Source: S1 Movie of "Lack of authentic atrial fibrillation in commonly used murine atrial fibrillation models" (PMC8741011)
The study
The authors examine several commonly used mouse models of atrial fibrillation, using electrical recordings and optical mapping of electrical excitation.

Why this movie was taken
It belongs to the acute drug model. A C57BL/6 mouse heart was isolated, perfused through the aorta at 37°C, treated with carbachol (1 µM, a cholinergic agonist) and burst paced at the right atrium (100 Hz, 10 s). The left atrium was filmed during the resulting tachyarrhythmia. The heart carries the membrane potential dye Di-4-ANEPPS, whose fluorescence changes with membrane voltage; recordings were smoothed in space and time to make movies. The grey image shows the tissue; any colour laid over it presumably represents the processed voltage signal, but no colour key is given. Single panel, no anatomical labels, so the exact borders of the atrium are not marked. Acquired at about 3000 frames/s; the printed clock runs from 19.116 to 32.076 ms (counter 59 to 100 of 392), and displayed frames are repeated. Scale bar 1 mm.

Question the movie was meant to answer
How does electrical excitation appear and travel over the left atrium during the induced tachyarrhythmia?

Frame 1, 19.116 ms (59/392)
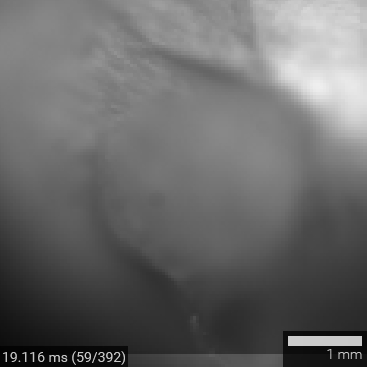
The left atrium is probably in the electrical gap between two excitation waves. No processed voltage signal lies over the tissue, so its myocytes are likely at rest or finishing repolarization, although activity below the display threshold would look the same. The smooth, rounded lobe, nearly 3 mm across, is presumably the left atrial appendage, with neighbouring heart tissue around it.

In each atrial myocyte, sodium channels open to produce the upstroke, and potassium currents restore the resting potential. Gap junctions pass current to the next cell, so excitation travels as a wave followed by refractory tissue. In mouse atria, conduction typically runs at several tenths of a millimetre per millisecond, so one wave should cross this lobe within several milliseconds. Di-4-ANEPPS in the membranes reports that voltage change.

Carbachol acts on M2 muscarinic receptors, whose G-protein βγ subunits open the acetylcholine-activated potassium channels. This is known to shorten the atrial action potential and refractory period, so tissue can be re-excited sooner and re-entry fits into a small atrium. Burst pacing of the right atrium supplied the trigger. The test now is where the next wave enters, and whether it sweeps across in order, breaks up or circles back; this frame cannot yet tell.

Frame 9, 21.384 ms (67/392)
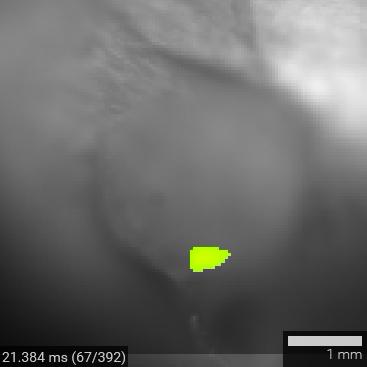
A new excitation has surfaced at the lower margin of the lobe, ending the quiet interval. Nothing crossed the display threshold until 21.060 ms; one camera frame later (0.32 ms), a patch about 0.55 by 0.35 mm carries the voltage signal, presumably depolarization, while the rest of the lobe stays silent. The myocytes there have probably recovered enough sodium channels to fire again.

The patch appeared too large, too fast, to have spread from one end, which would need about 1.7 mm/ms, well above usual atrial conduction. More likely, many cells crossed threshold almost together, as when a wave arrives broadside or rises from deeper muscle, although smoothing and thresholding would exaggerate this. Its straight side may be the analysis mask's edge, so the wave could have begun outside the mapped area. A local focus, an incoming wave and a returning re-entrant wave remain possible; the direction of spread should help separate them.

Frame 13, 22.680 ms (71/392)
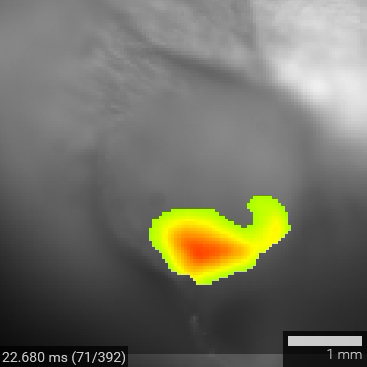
The excitation is now spreading as a wave, but unevenly. Toward the lobe's centre and its opposite flank, the front advances about 0.4 mm/ms, typical for atrial conduction through gap junctions. The first cells to fire keep the strongest signal, which builds over about 1.3 ms as they presumably progress through depolarization; smoothing also stretches this upstroke. No cells visibly repolarize behind the front yet.

Between 22.032 and 22.356 ms, an arm of excitation shot roughly 0.55 mm along the lobe's margin, then broadened and hooked inward. That apparent 1.7 mm/ms again suggests nearly simultaneous activation, perhaps through an underlying pectinate muscle bundle, although thresholding could contribute. The notch beside the arm may be later-activated or incompletely recovered tissue. A curved front alone does not establish rotation.

The spread past the patch's initial straight side argues against my earlier suggestion of a mask edge there. A focus or breakthrough from deeper muscle gains support, but the nearly stalled lower border leaves entry from outside possible.

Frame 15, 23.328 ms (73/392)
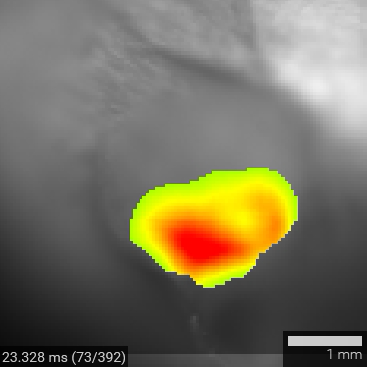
The two limbs of the wave have merged into one broad front moving toward the lobe's centre. Myocytes in the notch crossed threshold within one camera frame, by 23.004 ms, and their signal then kept rising, though it still lags the cells on either side. These cells were therefore excitable and merely late, which argues against my earlier suggestion that they were incompletely recovered. A concave front gets depolarizing current through gap junctions from both sides, which probably speeded this closure. The merger also leaves no sign of a wave turning around the notch.

The joined front advances about 0.5–0.6 mm/ms toward the centre and 0.4 mm/ms toward the flank opposite the arm, while the lower border barely moves, perhaps at the lobe's edge or the mapped area's limit. The first-activated cells are still strengthening about 2 ms after they appeared, longer than a single myocyte's upstroke usually takes; depth averaging and smoothing probably stretch it. No repolarization is visible yet, so the wave's origin and any re-entry remain open.

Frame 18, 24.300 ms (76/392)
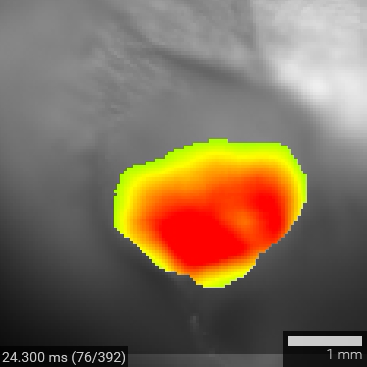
The wave is now invading the body of the lobe as a single broad, unbroken front. Myocytes ahead are being recruited at a steady 0.4–0.5 mm/ms through the centre, as expected for gap-junction conduction into excitable tissue. Spread slows toward both flanks, probably because the wave is running out of atrial tissue there or the wall curves away from the camera.

Along the lower margin, the signal strengthens while the border stays exactly fixed. That suggests a tissue or analysis boundary rather than conduction block, so the wave could have entered from beyond it.

The first-activated cells now sit at the top of the display scale, so their further depolarization, or its end, would be hidden. Parts of the marginal arm are reaching that ceiling too, which does not show that the two signals are equal. The late pocket between them keeps rising but remains the weakest part of the core, through its later activation, a weaker local dye signal, or both. With no recovery visible about 3 ms after onset, excitation occupies an area about 2.6 by 2 mm. No turning wave or breakup is visible; any re-entrant circuit could extend beyond this view.

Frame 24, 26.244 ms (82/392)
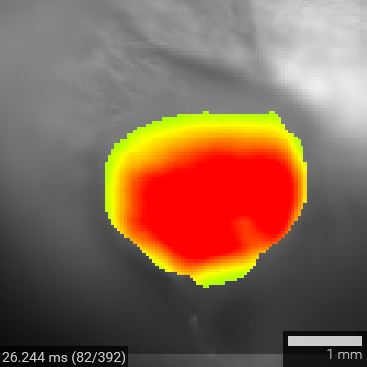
The wave has activated nearly all the visible lobe and is running out of tissue to recruit. Its leading edge slows from about 0.3 mm/ms to almost nothing by 26.244 ms. The zone of strong depolarization behind it first closes the gap at about 0.4–0.5 mm/ms, then slows to about 0.15 mm/ms. The front comes to rest along a smooth curve near the lobe's outline, which fits the lobe's far limit, or the edge of usable signal, better than a local conduction block. The lagging shoulder on one flank has filled in, so those myocytes were late but excitable.

The first sign of recovery is appearing on the side where the wave began. Signal along the lower margin falls from about 25.3 ms, and the late pocket, never fully level with its neighbours, weakens from about 25.6–25.9 ms. That is only about 2.5–3 ms after those cells crossed threshold, so potassium currents, including the carbachol-activated one, are probably already outweighing inward current there. Cells whose signal exceeds the display ceiling could be recovering unseen, so weak-signal regions would reveal the decline first. The wave has crossed once, in order, without visible breakup or rotation.

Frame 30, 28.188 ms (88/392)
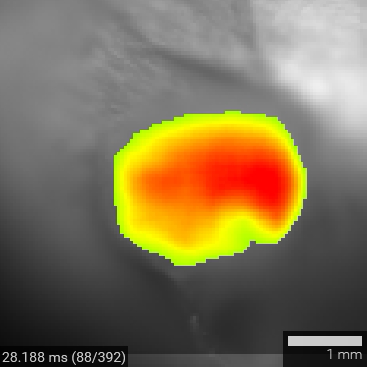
The atrial myocytes are now repolarizing from the side that fired first, confirming the hint of recovery there. The lower border withdraws up to 0.3 mm in 1.9 ms while the far border holds, as expected if the last cells to fire recover last. The decline starts gently, then spreads through the body of the lobe after about 27 ms, presumably as potassium currents, including the carbachol-activated one, outweigh inward current.

Recovery does not simply replay activation. The late pocket fired up to 1.6 ms after the first cells, yet both approach the display threshold together, about 5 and 7 ms after firing. The first cells decline at least as steeply, so the pocket arrives early because its signal peaked lower or its action potentials are shorter, rather than by falling faster. Strong depolarization persists beside it toward the arm's flank and fades sooner on the opposite flank. Muscarinic channel density or action potential duration probably varies between regions, although weaker local signal would also cross the threshold early. Such uneven recovery can favour re-entry in other atria, but no new front enters the recovering tissue here.

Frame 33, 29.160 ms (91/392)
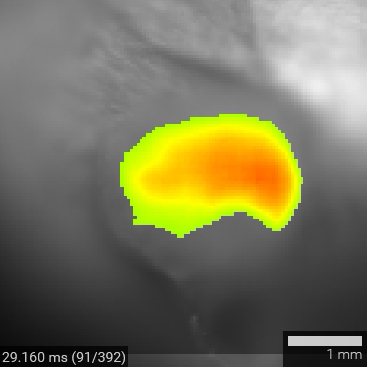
Repolarization is accelerating and now involves the whole visible lobe. The central part of the lower border withdraws almost 0.4 mm in 0.97 ms, more than twice its earlier rate, while the far border barely moves. Sodium channels in the myocytes losing signal there are probably recovering. That retreat resembles conduction speed, but recovery need not be conducted cell to cell; its sequence can reflect activation timing and local action potential duration.

Most of the late pocket drops below threshold by 28.512–28.836 ms. It follows the lowest margin and falls silent alongside the centre of the first-fired patch, although its cells fired later. Its opening deepens by about 0.3 mm within one camera frame, then widens more gradually, suggesting nearly synchronous recovery of a weak-signal patch rather than a conducted wave. The arm's flank remains strongest but declines alongside the rest, so its persistence may reflect larger signal as well as longer action potentials. No new excitation enters the vacated tissue, so this uneven recovery has not produced visible re-entry.

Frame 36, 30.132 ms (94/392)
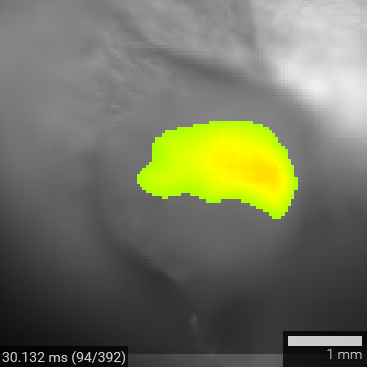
The atrial myocytes keep repolarizing largely in place, and recovery now closes in from several sides. The strongest signal fades sharply but stays toward the arm's flank, while the area above threshold shrinks by roughly a third in 0.97 ms. A retreating conducted wave would more likely carry its peak along; this pattern better fits potassium currents restoring each region locally.

The weak-signal shelf along the lower border, opposite the arm, drops about 0.3 mm back within one camera frame, then retreats more slowly. That burst probably means many cells fell below threshold nearly together. The border straightens as these neighbours catch up with the early-recovering pocket.

The far shoulder on the same flank then withdraws about 0.4 mm, mostly in the last two camera frames, while the rest of the far border moves only about 0.1 mm. Activation order alone therefore explains recovery less well than I suggested; shorter action potentials or weaker signal there probably contribute. No new front follows.

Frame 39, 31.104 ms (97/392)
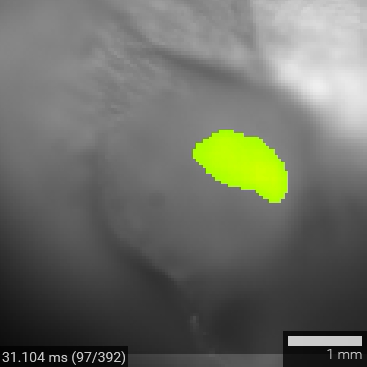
The last depolarized myocytes are now confined to an island toward the arm's flank and the far border, while the rest of the lobe has fallen below threshold. The area above threshold shrinks by roughly 60% in 0.97 ms, faster than before. Most is lost on the opposite flank, whose edge retreats about 0.75 mm, including nearly 0.4 mm in one camera frame as a weak tongue vanishes. The arm-side and far edges move only 0.1–0.2 mm.

The peak fades without travelling, and the island's signal is now nearly even and close to threshold. This again fits potassium currents repolarizing cells in place: where signal is shallow, a small fall removes many cells at once. Recovered neighbours probably also draw current out through gap junctions, hastening the end.

The arm's own marginal cells are already silent. The island lies just inward, mostly in cells that fired around 23.0–23.7 ms as the two limbs joined. Cells along the far border fired about 2 ms later but have already dropped out, so activation order alone does not explain the island; longer action potentials or stronger signal there would. No front re-enters the vacated tissue, so this lingering island has not yet seeded visible re-entry.

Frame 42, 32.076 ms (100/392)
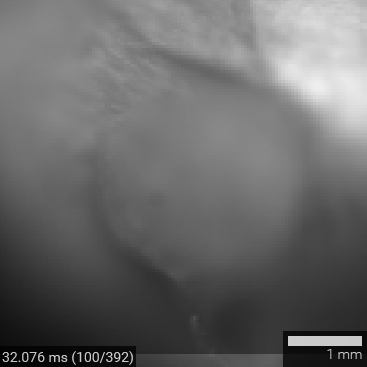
The left atrial lobe has completed one cycle of excitation and recovery and is electrically quiet again at the display threshold. The last island first narrows from both long sides to a strip, then loses about 0.5 mm from its end away from the arm's flank in a single camera frame, too fast for ordinary conduction. A remnant about 0.4 mm across survives until 31.752 ms where the signal had been strongest. It goes out without moving, supporting potassium-driven repolarization in place.

The lobe stayed partly above threshold for about 10.5 ms, while individual regions typically spent 5–7 ms there and the last survivors about 9 ms. This is consistent with brief, carbachol-shortened action potentials, although smoothing and the threshold also shape these times. Falling below threshold does not prove full rest; the last myocytes may still be partly refractory.

The wave crossed once, in an orderly sweep, and recovered unevenly without visible breakup, rotation or re-entry. A focus, deeper breakthrough, or a wave from a circuit elsewhere remains possible. No second wave has arrived by 32.076 ms, 10.7 ms after this one surfaced, so the tachyarrhythmia's cycle length must exceed that here; its mechanism remains open.

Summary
In this carbachol-treated left atrium, excitation passes between myocytes as sodium channels fire and gap junctions carry current onward; potassium currents then restore rest. Di-4-ANEPPS reports one such cycle in the noted frames. The lobe, probably the appendage, is silent at the display threshold through 21.060 ms, then a patch activates at its lower margin by 21.384 ms. An arm appears along the margin by 22.356 ms and merges with the main front around 23.0–23.3 ms. The joined wave crosses the body of the lobe at about 0.4–0.6 mm/ms, close to the 0.46 mm/ms reported for untreated mouse atria [PMC13314122], then slows near the far border and fills nearly all the lobe by 26.244 ms.

Recovery begins at the lower margin from about 25.3 ms. The first-fired cells and a later-fired pocket beside them drop below threshold together around 28.5 ms. Depolarization then fades largely in place, lingering just inward of the arm (30.132–31.752 ms), and the lobe is quiet at 32.076 ms. The brief signal fits potassium channels opened through M2 receptors, but this movie has no untreated comparison.

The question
Largely answered for this surface. Excitation appears at the lower margin and sweeps to the far border as one largely unbroken front, after two limbs merge (21.384–26.244 ms), then recovers unevenly (28.188–32.076 ms). The recording continues to 77.112 ms and shows two more waves, surfacing at 40.500 and about 60.9 ms in the same place and following nearly the same route. The intervals are about 19 and 20 ms, or roughly 50 excitations per second: a rapid, fairly regular tachyarrhythmia over three beats. I saw no breakup, rotation or visible re-entry on this surface.

The movie does not show where the waves began. The lobe is silent at the display threshold for about 9 ms between them, so a circuit turning continuously within this visible face is unlikely. A focus, breakthrough from deeper muscle, or a larger circuit elsewhere would all fit.

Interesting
1. The second wave is slow. It crosses the body of the lobe at about 0.2 mm/ms, against about 0.4 for the first and third, and its signal is weaker in much of the lobe. Its myocytes may have fired with fewer recovered sodium channels, so the rhythm may run near the limit of recovery and alternate beat to beat. Low to moderate confidence: there are only three beats, and a weaker signal crosses a fixed threshold later. Test with unsmoothed maps over many beats and paced restitution curves.

2. Recovery does not fully follow activation order. The pocket fires up to 1.6 ms after the first cells but falls silent with them, while tissue just inward of the arm outlasts later-firing cells at the far border. Muscarinic channel density or action potential duration may vary regionally. Low confidence: where the display is not saturated, time above threshold closely tracks local signal strength, and the pocket is weak in all three waves. Test with microelectrodes before and after carbachol, or by blocking the channels with tertiapin-Q.

3. The marginal arm lights about 0.55 mm within one camera frame and appears in all three waves, with a separate speck ahead of its tip in the third. A fixed structure, such as a pectinate bundle delivering excitation from below, might explain this. Low to moderate confidence; thresholding could exaggerate the jump. Test with unsmoothed activation maps and histology of the same lobe.

